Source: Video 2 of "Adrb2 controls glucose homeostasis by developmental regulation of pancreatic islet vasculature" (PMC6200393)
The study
The authors delete the β2-adrenergic receptor gene (Adrb2) in the mouse pancreas with Pdx1-Cre (Adrb2 cKO) and test what the receptor does in pancreatic islets and in blood glucose control.

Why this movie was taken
It is part of a test of calcium responses in islets. One isolated islet from a female Adrb2 cKO mouse, attached to a laminin-coated glass-bottom dish, is loaded with the calcium dye Fluo-4 AM (grey, brighter when calcium inside cells rises). A companion movie shows a control (Adrb2 f/f) islet. Spinning-disk confocal, 40X objective, 37°C; ten 1 µm optical slices every 15 s. By the methods, the islet is in 2.8 mM glucose for 5 min, then glucose is raised to 20 mM for 10 min, then KCl is added to 30 mM for 10 min (about 25 min in all). Playback is 15 frames per second. No clock or addition marks are visible in the first and last frames. The scale bar length is not stated for the movie; it is 50 µm in the related figure. Whether the movie shows a projection or a single slice is not stated.

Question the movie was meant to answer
Does the Fluo-4 signal in the islet cells change over the recording, when, and in which cells?

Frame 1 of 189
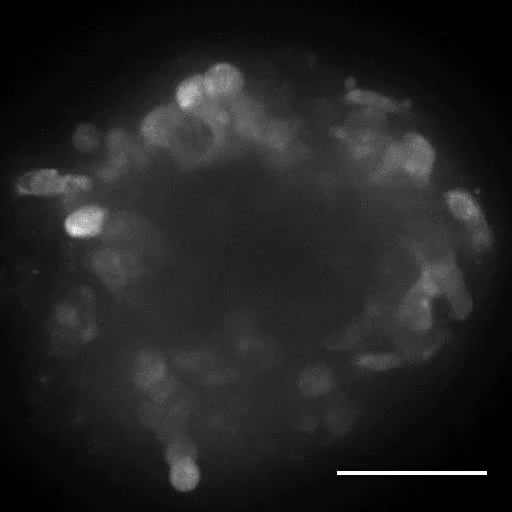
This mouse islet is a small endocrine organ, mostly insulin-secreting β cells, with glucagon-secreting α cells and δ cells concentrated in an outer mantle. In β cells, glucose metabolism normally raises ATP, which closes K-ATP channels. The membrane then depolarizes, voltage-gated calcium channels open and the calcium entering triggers insulin release, with gap junctions synchronizing neighbours. Pdx1-Cre removes Adrb2 from the pancreatic epithelial lineage but should spare endothelium. The glucose step asks whether this coupling works without the receptor; KCl then depolarizes cells directly, bypassing metabolism and testing the calcium channels themselves.

By the protocol the islet should now be in 2.8 mM glucose, with most β cells electrically quiet. Consistent with that, most visible cells have low-to-moderate Fluo-4 signal, and only a few at the edge stand out, the strongest being an isolated oval cell. These could be α cells, which are often active in low glucose, or cells that loaded more dye or are damaged; one frame cannot separate these. The elongated rim cells might be stromal or endothelial. The dark core need not mean low calcium, since AM dyes penetrate intact islets poorly and deep light scatters. Each cell's change from its own baseline will therefore be the useful measure.

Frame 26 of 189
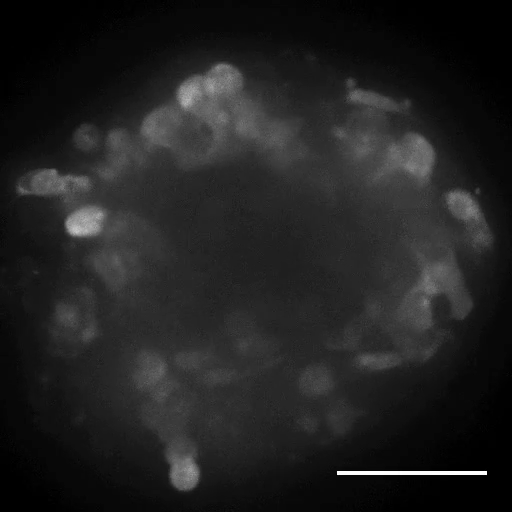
The islet stays at a quiet baseline: most cells hold their Fluo-4 signal within a few percent, and no rise spreads between neighbours. That is what β cells should do in low glucose, where open K-ATP channels keep the membrane polarized and voltage-gated calcium channels mostly shut. The strongest oval cell does not pulse; it fades steadily, by about 12%, and the rounded cells at the upper rim fade nearly as much. Bleaching or dye loss from heavily loaded cells could explain this, though a slow fall in calcium cannot be excluded. The lack of pulsing weakens the idea of an α cell firing in low glucose but does not remove it, since in one Fluo-4 study about a fifth of α cells did not oscillate (PMC3471958).

The clock can be settled: each calcium image is held for two frames, so sampling every 15 s means 7.5 s per frame. The islet is therefore about 3 min into low glucose, before the planned step, and its silence says nothing yet about Adrb2 loss.

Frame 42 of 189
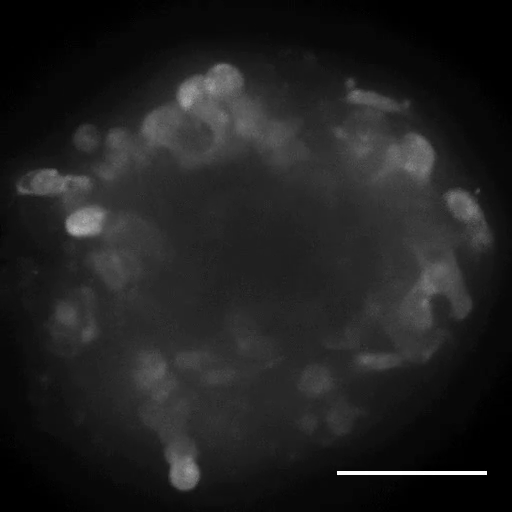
The islet remains at its quiet baseline: no cell or group of neighbours shows a Fluo-4 rise, so there is no sign yet of the coordinated calcium entry expected when coupled β cells depolarize. The brightest cells keep dimming, the oval cell by another 6% and the rounded cells at the upper rim by about 5%, while most others change by 2% or less. Bleaching or dye loss from the most heavily loaded cells fits that pattern. β cells can also briefly lower cytosolic calcium after a glucose step, as new ATP drives uptake into the ER, but this decline began at the start and runs without a break, so it needs no glucose signal.

At 7.5 s per frame the recording has reached about 5.3 min, just past the planned step, yet nothing has disturbed the islet. Either glucose has not been added or it has only just arrived, and silence is then the low-glucose baseline or the normal metabolic delay. It gives no evidence for or against an effect of Adrb2 loss.

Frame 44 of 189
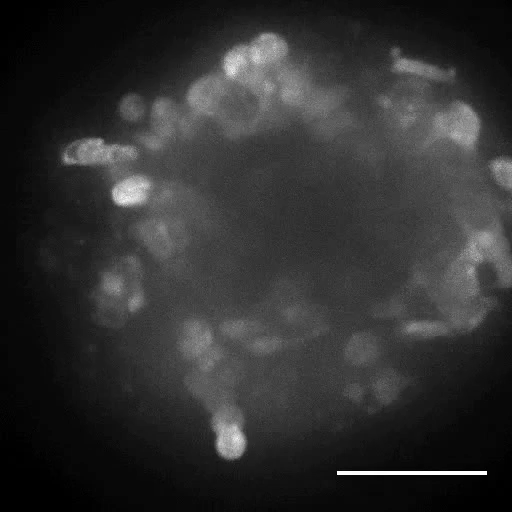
The islet has probably just been disturbed by the glucose addition, but its cells show no convincing calcium response yet. The whole cell cluster shifts as a rigid unit, with neighbours keeping their arrangement, as expected if the dish was moved or medium was added. Fluo-4 signal also steps up in nearly every cell at once, including the elongated rim cells, the oval cell and the dark core. The faint haze outside the islet rises by a similar proportion, about 60%, and so does the grain. β-cell calcium entry should instead favour excitable cells, follow a metabolic delay and leave the surrounding medium unchanged, so this brightening is best read as changed display scaling or exposure when recording resumed.

The disturbance falls at about 5.5 min of recorded time, close to the planned 5 min, which supports reading it as the glucose addition; any unrecorded pause would come on top. The silence so far is then low-glucose baseline. Responses should now be judged cell by cell against a new baseline after the shift.

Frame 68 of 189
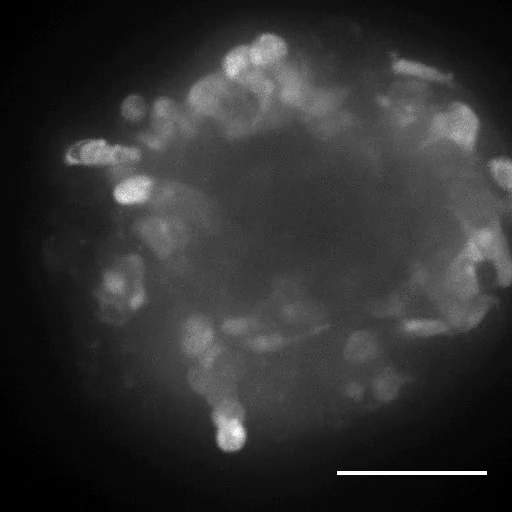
The islet contracts slightly about a minute after the probable glucose addition, while its cells still show no coordinated calcium wave. The rim cells move inward together by about 1% of the islet's width and height between roughly 1 and 3 min after the disturbance; before that, their spacing was steady. This delay suggests new solution arriving gradually. Going from 3 to 20 mM glucose adds about 17 mOsm (PMC11233695), enough to draw a little water from the cells, though focus drift could look alike.

Fluo-4 signal rises over the same minutes by about 3% in the typical cell and in the core. A 1% linear contraction would concentrate dye by about 3%, so no calcium rise is needed. Two exceptions stand out. The lower cell of the rounded pair brightens by about 12%, and the oval cell stops its steady fading for about 2 min. Either could be a small calcium rise, or a change of focus, since both cells also move.

Three minutes in 20 mM glucose is still early: in a comparable static-bath Fluo-4 assay, wild-type mouse islets rose about 5 min after the step (PMC4390334).

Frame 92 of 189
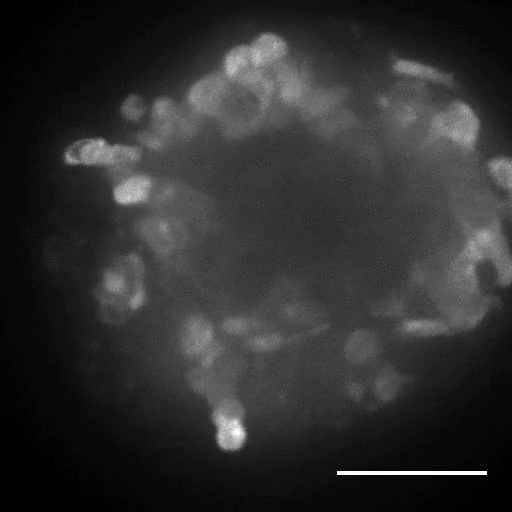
The islet's cells show no new calcium response. No further rim cell brightens, no neighbours rise together, and no slow oscillation appears. The lower cell of the rounded pair keeps its earlier gain and now outshines the oval cell, which has resumed fading, by about 11%; most other cells lose about 3–4%. This fits dye bleaching or leakage better than a coordinated drop in calcium. The contraction has stopped and the rim cells keep their spacing. The large cell at the upper rim shows its darker center, possibly a nucleus, more crisply, but it does not brighten, so a small focus change is likely.

If glucose rose at the earlier disturbance, the cells have had about 6 min in 20 mM, somewhat less if the solution mixed slowly. Healthy mouse islets would usually have begun a first peak by now, so weak glucose-to-calcium coupling in the visible cells is becoming more plausible. Adrb2 loss is only one possible cause; poor viability, insensitive dye or unreadable core β cells could give the same silence. A KCl rise would show that the cells can still admit calcium and that Fluo-4 can report it.

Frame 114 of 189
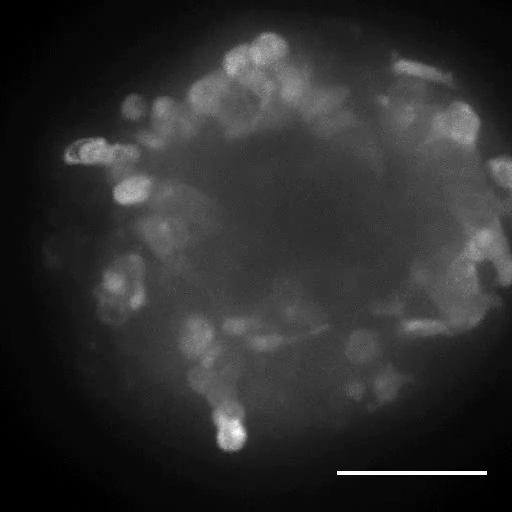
The islet passes this interval without a visible calcium response. No rim cell rises and holds, and neighbours do not brighten together. The oval cell fades by a further 7%, most cells by about 3%, and the lower cell of the rounded pair alone keeps its level. The general fading, together with softer detail in the large upper rim cell, fits bleaching and a small focus drift rather than calcium leaving the cytosol. The rim cells also regain a little of their earlier spacing, as cells recovering volume would, but a focus drift could do the same.

If glucose rose at the earlier disturbance, the cells have now had almost 9 min in 20 mM glucose. A slow start is therefore a less convincing explanation. Probably the visible β cells fail to turn glucose into enough depolarization for calcium entry, or they are unhealthy, or their dye cannot report it. Not all rim cells need be β cells, and the core remains unreadable.

KCl should arrive about now, but nothing here marks its addition. A rise would point to a fault upstream of the calcium channels; continued silence would point to poor viability, the channels or the dye.

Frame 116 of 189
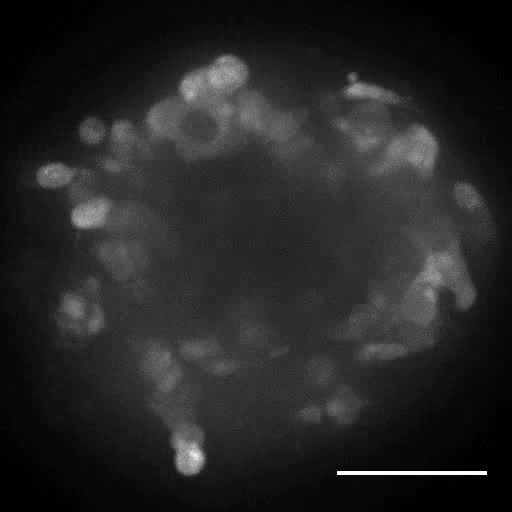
The islet has probably just received KCl, yet its cells show no calcium rise. The whole cluster is displaced as one unit, with neighbours keeping their arrangement, as at the first disturbance. The two shifts lie 9 min of recorded time apart and about as much remains, which fits the planned glucose and KCl periods with short unrecorded pauses.

High potassium should depolarize β cells within seconds and open their voltage-gated calcium channels without any metabolism. Instead, Fluo-4 signal drops everywhere at once, by about a fifth in the core and a quarter in the haze outside the islet. That reverses most of the step at the first disturbance, so it is again a change of display scaling or exposure rather than calcium leaving the cytosol. The focal plane has also changed: the large upper rim cell shows its dark center more clearly, and the leftmost cell changes from an elongated to a rounded profile. A small rise could be hidden by both changes. Potassium may also still be mixing, since the islet contracted only about a minute after the first addition, so the next frames are decisive.

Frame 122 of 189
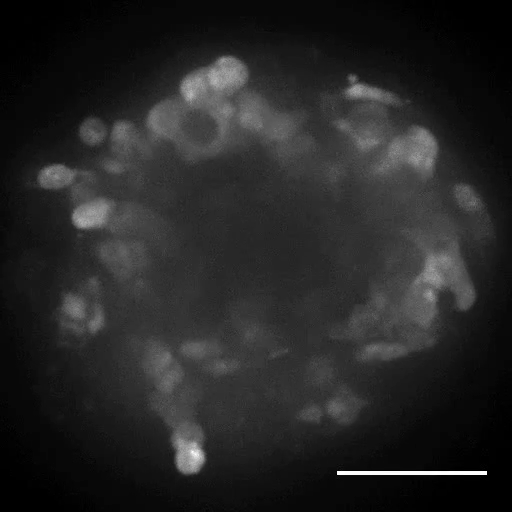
The islet's cells still show no calcium rise after the probable KCl addition. The oval cell, the rounded pair and the elongated rim cells all hold their Fluo-4 level within about 1–2%, and nothing spreads from the rim toward the core. If KCl went in at the last shift, about 45 s have passed. Healthy β cells reached by 30 mM potassium would normally depolarize and admit calcium within seconds, and rim cells should be reached first. In the companion control islet, Fluo-4 signal was already near its peak in the first image after the equivalent addition.

This silence begins to weaken the idea of a fault confined to glucose metabolism or K-ATP closure, but solution may not have reached the islet yet: after the glucose addition the first sign of its arrival, the contraction, took about a minute. Only at the very end of this interval do the rim cells begin to move inward. Adrb2 loss alone would not be expected to abolish the direct response to KCl.

The leftmost cell keeps its new rounded profile, so the focal plane shifted lastingly at the addition, and cells are best compared with their level just after it.

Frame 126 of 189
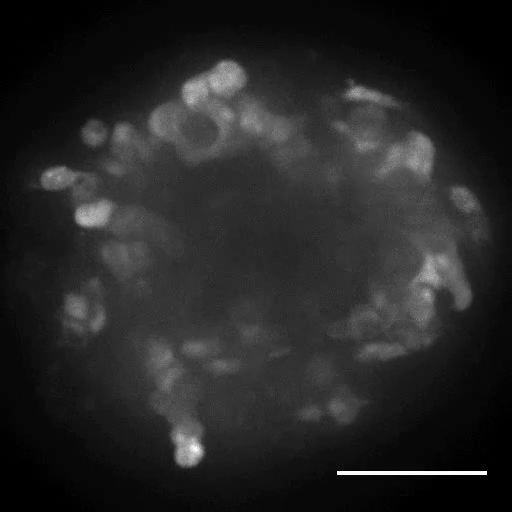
The islet is now shrinking as a whole, probably because the added KCl has made the medium hyperosmotic and is drawing water out of its cells. Within four frames (30 s) the distances between rim cells fall by about 1.4%, each cell moving inward by about 1–2 µm if the bar is 50 µm, while neighbours stay together. A dish shift would carry them all in one direction. KCl brought to 30 mM adds some 50–60 mOsm, against about 17 for the glucose step, which fits a stronger contraction than the first. A focal plane moving toward a pole of the rounded islet could look similar.

Fluo-4 signal rises in step with the shrinkage: by about 4% in the typical cell and 5–8% in the core, 8% in cells of the lower right rim and 11% in the oval cell, while several rim cells stay level. Shrinkage of this size would concentrate dye by about 4%, so most of the rise needs no calcium. The excess in the oval and lower right cells could be modest calcium entry, or refocusing. If the shrinkage marks KCl's arrival, about a minute after the shift, slow mixing explains the previous silence.

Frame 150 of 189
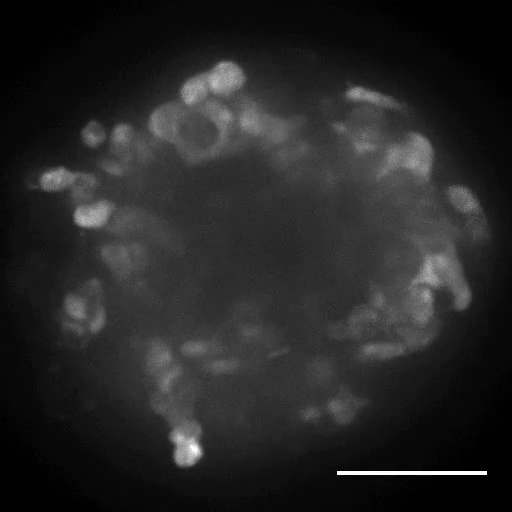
The islet's shrinkage and its small Fluo-4 rise both reach their limit early in this interval, then begin to reverse. The rim cells stop moving inward about 1 min after the shrinkage began, with the islet about 2% narrower and shorter than just after the KCl shift, and then slowly regain nearly a fifth of that. Fluo-4 peaks with the contraction, about 7% above its level just after the shift in the typical cell, near 11–12% in the core and 15% in the oval cell, and drifts down. A 2% linear contraction would concentrate dye by about 6–7%, so water loss accounts for the typical rise; partial volume recovery and bleaching suit the decline, though focus drift remains possible.

About 4 min after the probable KCl addition, the cells therefore show no clear depolarization response. The control islet's rim brightened by more than half in its first image after KCl. Slow mixing is now much less convincing, because something evidently reached this islet.

Dye retention suggests largely intact membranes, so outright death is unlikely for most cells. More probably they lack functional calcium entry, have dye that is compartmentalized or unresponsive, or are partly non-β cells. Without this positive control, the glucose silence cannot be pinned on Adrb2 loss.

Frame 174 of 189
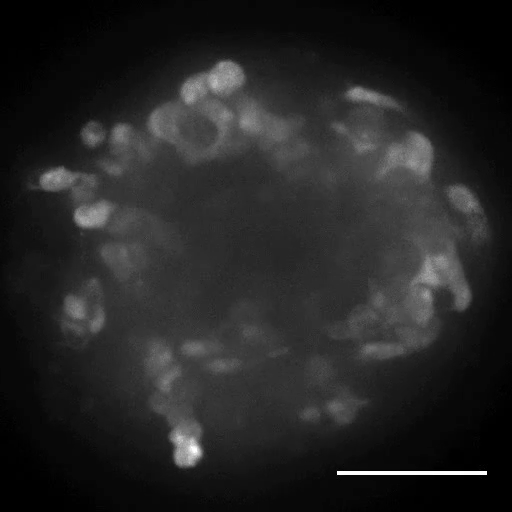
The islet stays without a clear calcium response: just over 7 min after the probable KCl addition, its cells show neither a delayed rise nor the start of oscillations. The small Fluo-4 rise that came with the contraction continues to drain away, by about 3% in the typical cell and 8% in the oval cell. Bleaching, dye loss or gradual volume recovery is enough to explain the change. Sustained depolarization would normally leave a raised plateau, and none is apparent beyond what the smaller volume would produce.

The rim cells regain only another 0.2% or so of their spacing, which is compatible with slow volume recovery but too little to separate it from focus drift.

The dark center of the large upper rim cell is probably not a nucleus, as I suggested earlier: it spans about 13 µm if the bar is 50 µm, too wide for a typical islet nucleus, and Fluo-4 usually enters nuclei. A vacuole, or an unloaded cell surrounded by loaded neighbours, fits better. Either would add to the doubt about health or dye loading, leaving Adrb2's role unresolved.

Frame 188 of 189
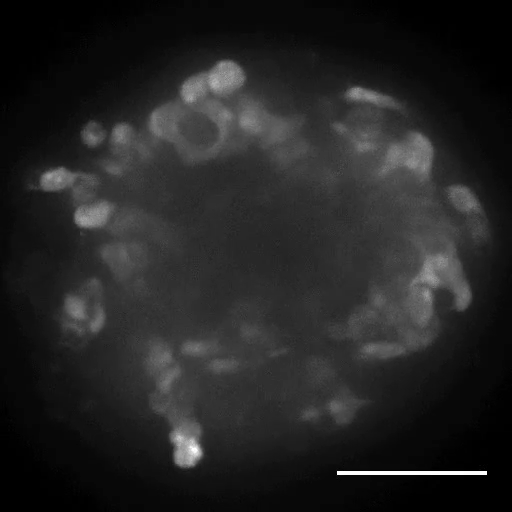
The islet ends the recording without a clear calcium response to either probable addition. Over this last interval the rim cells keep their positions and lose about 2% of their Fluo-4 signal, the oval cell about 5%, which bleaching or dye loss can explain. The typical cell is now back slightly below its level just after the second shift, although the islet has regained only about a third of its lost spacing. If KCl entered then, the cells have spent about 9 min with it and show no plateau that calcium must explain.

The steps at the two shifts looked optical, and the small rises that followed each contraction are mostly what concentrated dye would give. The companion control islet brightened strongly at both additions. A failure to KCl as well as glucose points beyond metabolism and K-ATP closure, to calcium entry itself, cell health or dye reporting, or to weaker delivery of the solutions to this dish.

I earlier said Adrb2 loss alone should not abolish the KCl response. That holds for acute loss, but Pdx1-Cre acts from embryonic life, so impaired β-cell maturation or reduced calcium channel expression is possible. Several islets of each genotype under identical loading, plus channel measurements, would be needed to support that.

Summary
In a β cell, glucose metabolism raises ATP and closes K-ATP channels; depolarization then opens calcium channels, and the calcium entering triggers insulin release. Gap junctions coordinate neighbours, while KCl bypasses metabolism. Throughout this movie, the visible cells of the Adrb2-deleted islet show no clear calcium response, whereas the companion control islet brightens strongly after both additions.

Each image is held for two frames, so 15 s sampling gives 7.5 s per frame and 23.5 min of recorded time. The islet sits at a quiet baseline to about 5.3 min while its brightest cells fade. Whole-islet shifts at frames 44 (5.5 min) and 116 (14.5 min) probably mark the glucose and KCl additions. The first brings a near-uniform brightening that mostly reverses at the second; because the haze outside the islet and the grain change with it, it is probably display scaling or exposure. About a minute after each shift the islet contracts, by about 1% and then 2% in linear size, and Fluo-4 rises with it by about 3% and then 7% in the typical cell. No wave or oscillation follows. After frame 132 (16.5 min) both changes partly reverse.

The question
Mostly answered for the visible cells. Fluo-4 signal changes, but little of the change needs calcium. Frames 1–42 are baseline, 44–114 probable high glucose, and 116–188 probable KCl. The steps at the shifts are optical, and the typical rises (frames 54–70 and 122–132) match dye concentrated by shrinkage. A modest calcium rise remains possible where the change exceeds this: the lower cell of the rounded pair after glucose (about 12%), and the oval and lower right rim cells after KCl (10–15%). In the control, the bright rim rises by over half after each addition in its first well-focused image. Core β cells are unreadable, rim cell types and addition times are unmarked, and rescaling could hide a small immediate response. Because even KCl gives no clear rise, the movie cannot separate impaired calcium entry from poor health, dye reporting or weaker stimulus delivery; cause requires replicates.

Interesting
1. The islet contracts twice, each time about a minute after a probable addition, and partly recovers. Osmotic water loss fits the order, the delay and the larger second step, but focus drift is a serious alternative. The control contracts more, by roughly 8–10%, and at once, so the solution may have reached this islet later or weaker, or calcium may add to the control's contraction. Confidence in the contraction is high, in its cause low to moderate. Z-stack volume measurements with mannitol controls, a tracer dye in the added solutions, and KCl replacing NaCl would test it.

2. The lower cell of the rounded pair brightens by about 12% in the first minutes of probable high glucose and keeps that gain while the oval cell fades. This may be calcium accumulation in a responsive, stressed or different cell type, or refocusing and dye redistribution. Confidence in calcium is low. A ratiometric indicator, a viability dye and later hormone staining would distinguish these.

3. A ring of signal surrounds a dark center about 13 µm wide in the upper rim, clearest at frames 126 and 188. It could be a vacuolated cell or an unloaded cell or space among loaded neighbours. Confidence in the structure is fairly high, but in its identity low. Membrane and nuclear dyes, then electron microscopy across several control and cKO islets, would identify it.

